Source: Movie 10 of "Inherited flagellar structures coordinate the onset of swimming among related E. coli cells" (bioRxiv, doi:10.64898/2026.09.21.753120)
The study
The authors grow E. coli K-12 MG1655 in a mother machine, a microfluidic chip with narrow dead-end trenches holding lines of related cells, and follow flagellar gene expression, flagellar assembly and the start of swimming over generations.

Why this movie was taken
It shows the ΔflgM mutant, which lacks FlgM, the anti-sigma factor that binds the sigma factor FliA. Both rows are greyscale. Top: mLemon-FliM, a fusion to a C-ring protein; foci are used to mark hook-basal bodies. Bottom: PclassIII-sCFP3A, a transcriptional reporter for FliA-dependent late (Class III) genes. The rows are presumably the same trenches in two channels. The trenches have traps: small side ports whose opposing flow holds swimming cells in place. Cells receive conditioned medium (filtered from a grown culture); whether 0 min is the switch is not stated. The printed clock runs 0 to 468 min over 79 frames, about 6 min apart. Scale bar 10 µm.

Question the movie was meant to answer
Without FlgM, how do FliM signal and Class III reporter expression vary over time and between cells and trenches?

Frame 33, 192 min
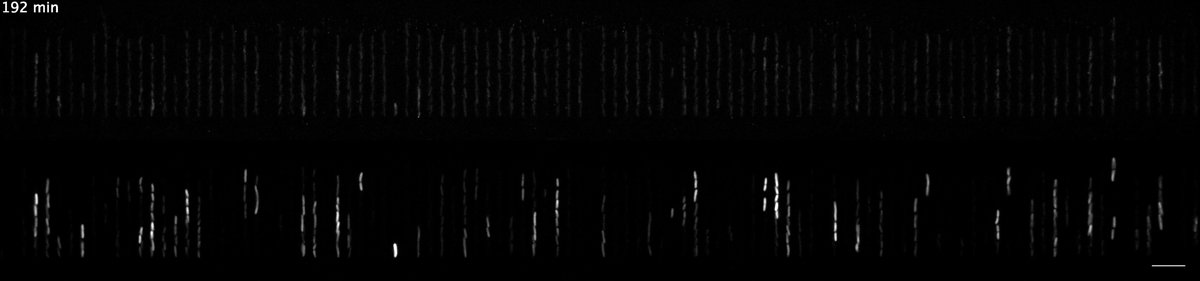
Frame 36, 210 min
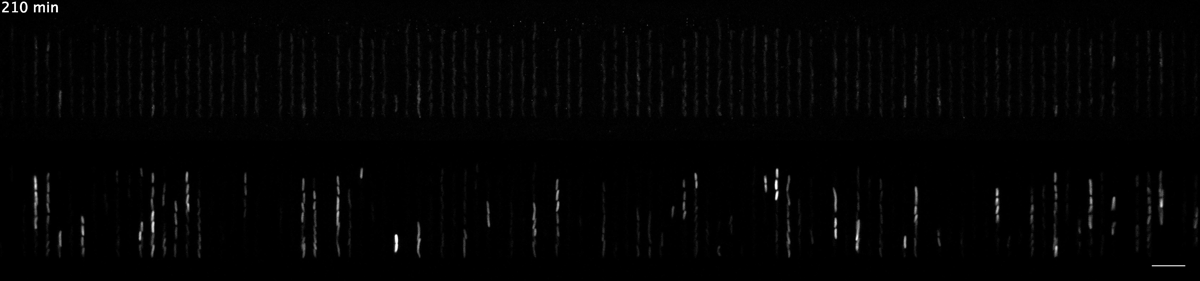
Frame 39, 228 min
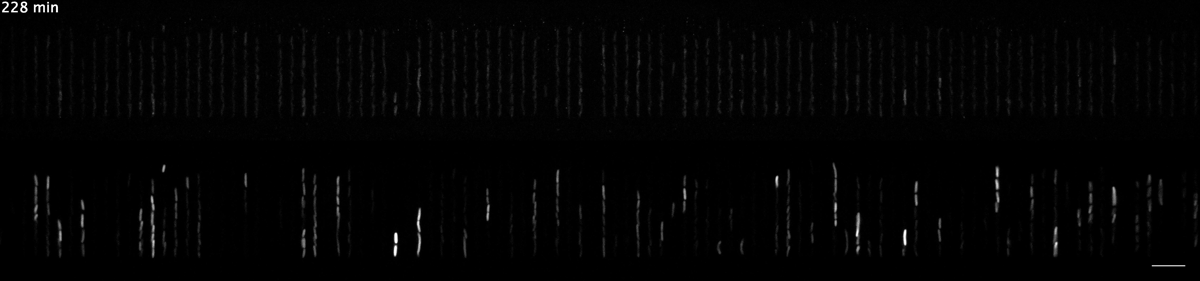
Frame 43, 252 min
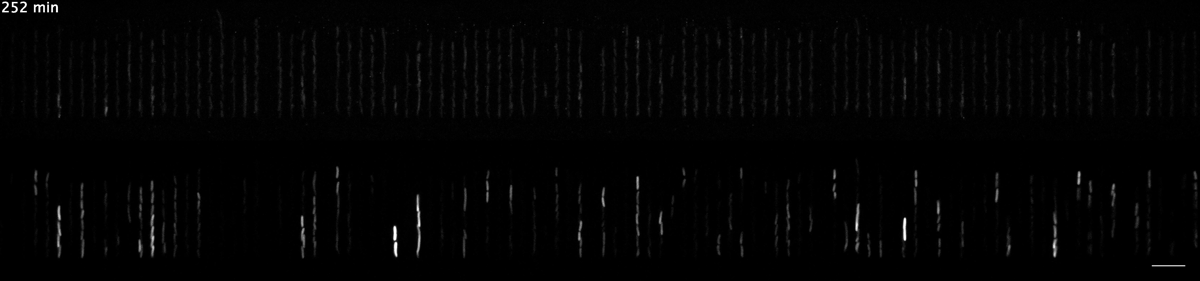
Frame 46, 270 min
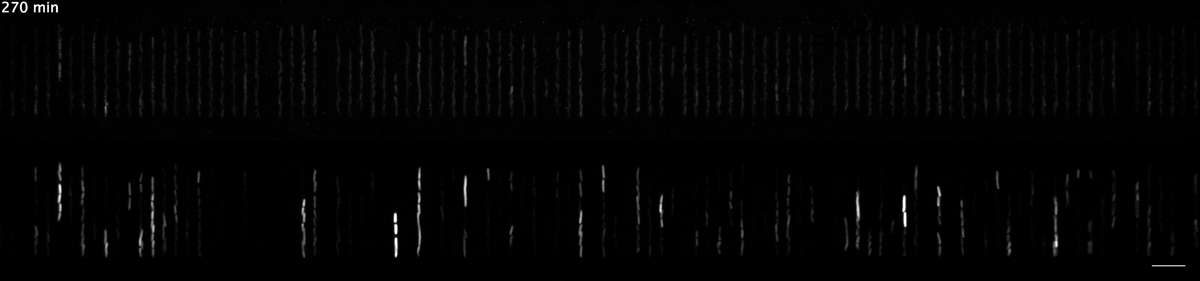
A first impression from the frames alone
Class III stays saturated through several doublings while FliM is weak. Frames: one FliM-weak daughter remains at the closed end at 192-210 min. It and its descendants stay saturated while expanding from one cell to a column of about 25 µm by 330 min, with FliM regained visibly only around 306-324 min. Established: fliA is also transcribed from a FliA-dependent promoter. Inference: that expansion would dilute a stable reporter several-fold, so synthesis probably continued although the Class II readout was low. In a strain without FlgM, FliA autoactivation could hold Class III on after the FlhDC pulse ends. A start far above display saturation could hide dilution, so this is not proven.

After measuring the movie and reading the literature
Late flagellar reporter outlasts FliM synthesis, then fades
In one family of E. coli lacking FlgM, cells went on making a late flagellar reporter for about an hour while net production of the motor protein FliM was near zero, and the reporter's production then slowed before a second burst raised both; whether leftover sigma factor or weak self-activation carried it was not tested.

What could not be tested comes first. FliA was not imaged, no wild-type control was usable (0 of 3 other movies), and the paper's Class II reporter contains a FliA-dependent promoter. The cause below is inferred, and the case is one family.

Without FlgM, late (Class III) flagellar genes should run whenever free FliA is present. The first reader saw a family that seemed to stay fully on through several doublings with little FliM, and suggested FliA autoactivation.

The family is real: one closed-end cell at 186-192 min becomes a column 5.5 times longer by 330 min. It is the brightest long run in the array, though at a low threshold three other trenches have longer runs. 'Saturated' misleads: only cell cores clip, clipped rows fall from about 80% to 20% by 324 min, and fitted peak intensity falls by about a third.

Because clipping is mild, the total can be followed. From 192 to 288 min it rises about 2.5-fold, corrected or not, while length rises 3.3-fold. Dilution cannot raise a total, so synthesis continued, as the reader suspected. Net FliM synthesis was near zero meanwhile. But FliM itself was not low at first: 5-7 SD above dark cells at 186-204 min, reaching their level only near 282 min.

Synthesis then slowed. Per cell length it falls from 7-18 to a minimum of 0.4 after clip correction, or from 8-11 to 3.5 uncorrected, and recovers as FliM rises. A lasting held-on state is therefore not supported. Across 198 overlapping windows from 50 other trenches, Class III rate follows FliM concentration (rho 0.81) more than FliM rate (0.45), and 12 of this family's 16 tail windows fit that relation. A leftover, diluting FliA pool would explain this, and pool models fit better than constant synthesis per length.

Evidence against that reading: 4 of 16 tail windows, and 3 first-pulse windows, lie 2.2-4.3 SD above the relation; the uncorrected rate stays flat from 186 to 240 min starts while FliM excess halves; the models used only corrected, autocorrelated totals; and part of the FliM fall is an unexplained one-frame drop. Temporary autoactivation therefore stays possible, at about 20%.

Synthesis without net FliM production is also common elsewhere in the array (105 windows, 44 trenches), so it is probably ordinary for this mutant. All ΔflgM figures (4, S9, S10) lack a growth-corrected decay phase. The nearest opened paper, on Salmonella, shows FliA feedback and hysteresis in populations (PMC4173784). What remains new is a single-lineage example, worth modest interest.

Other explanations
(a) FliA autoactivation prolongs Class III after the early pulse: about 20%. For: FliA-dependent fliA promoter; 4 of 16 tail windows in excess; flat uncorrected rate for windows starting 186-240 min. Against: synthesis slows by 246-270 min starts in both corrected and uncorrected data; constant synthesis per length fits worse; in Salmonella FliA is inefficiently translated from the class 3 transcript (PMC4173784). A lasting held-on state is not supported; a temporary one is not excluded.
(b) Early-gene expression never fully stopped and FliM under-reports it (bleaching, noise, plasmid reporter, mixed fliL promoter): about 20%. FliM is 5-7 SD above dark cells at 186-204 min, though its net rate is near zero.
(c) Pure dilution from far above saturation: about 5%. Unclipped flanks put the starting peak near 370; about 2.5 times more total would be needed. An unknown nonlinear display table would weaken this.
(d) Slow CFP maturation or lingering mRNA: about 5%; not tested.

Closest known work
Nearest opened: PMC4173784 (Salmonella): FliA feedback through the hybrid class 2/3 fliAZ promoter is needed for bistability and acts via FliZ; hysteresis; ΔflgM resembles wild type. Same: FliA feedback and history dependence. Differs: population snapshots of class 2 reporters, no lineages.
PMC4183435 (opened; E. coli, bulk): FliA binds and can drive fliAZY and, weakly, fliL. Same: basis for autoactivation and a caveat on FliM as an early readout.
PMC13716390 (opened; E. coli mother machine): Class 2 and 3 on/off states lasting several divisions, citing Kim et al. 2020, which my search did not find and I did not open. Differs: about growth cost; the passages returned do not concern ΔflgM.
PMC5809477 (abstract opening only; not compared).
Left as new: one ΔflgM family in which late-reporter synthesis outlasts net FliM synthesis by about an hour.

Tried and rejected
Pure dilution hidden by extreme clipping: tested on unclipped flanks, judged unlikely. First FliM measurement misregistered (150 px); redone at 140 px after cross-correlation. Global dimming as the cause of the FliM drop at 186 min: not settled; total FliM of other trenches changed 2%, but their brightest 1% fell 143 to 129 (about 10%). Class II against Class III rates in Movies 9 and 4: 4 and 0 unclipped windows, no conclusion. Not run: models on uncorrected totals, a bleaching estimate, a wild-type comparison. Several searches on pulsing, FliA feedback and FliA proteolysis found no closer paper; the index is limited, so absence is weak evidence.

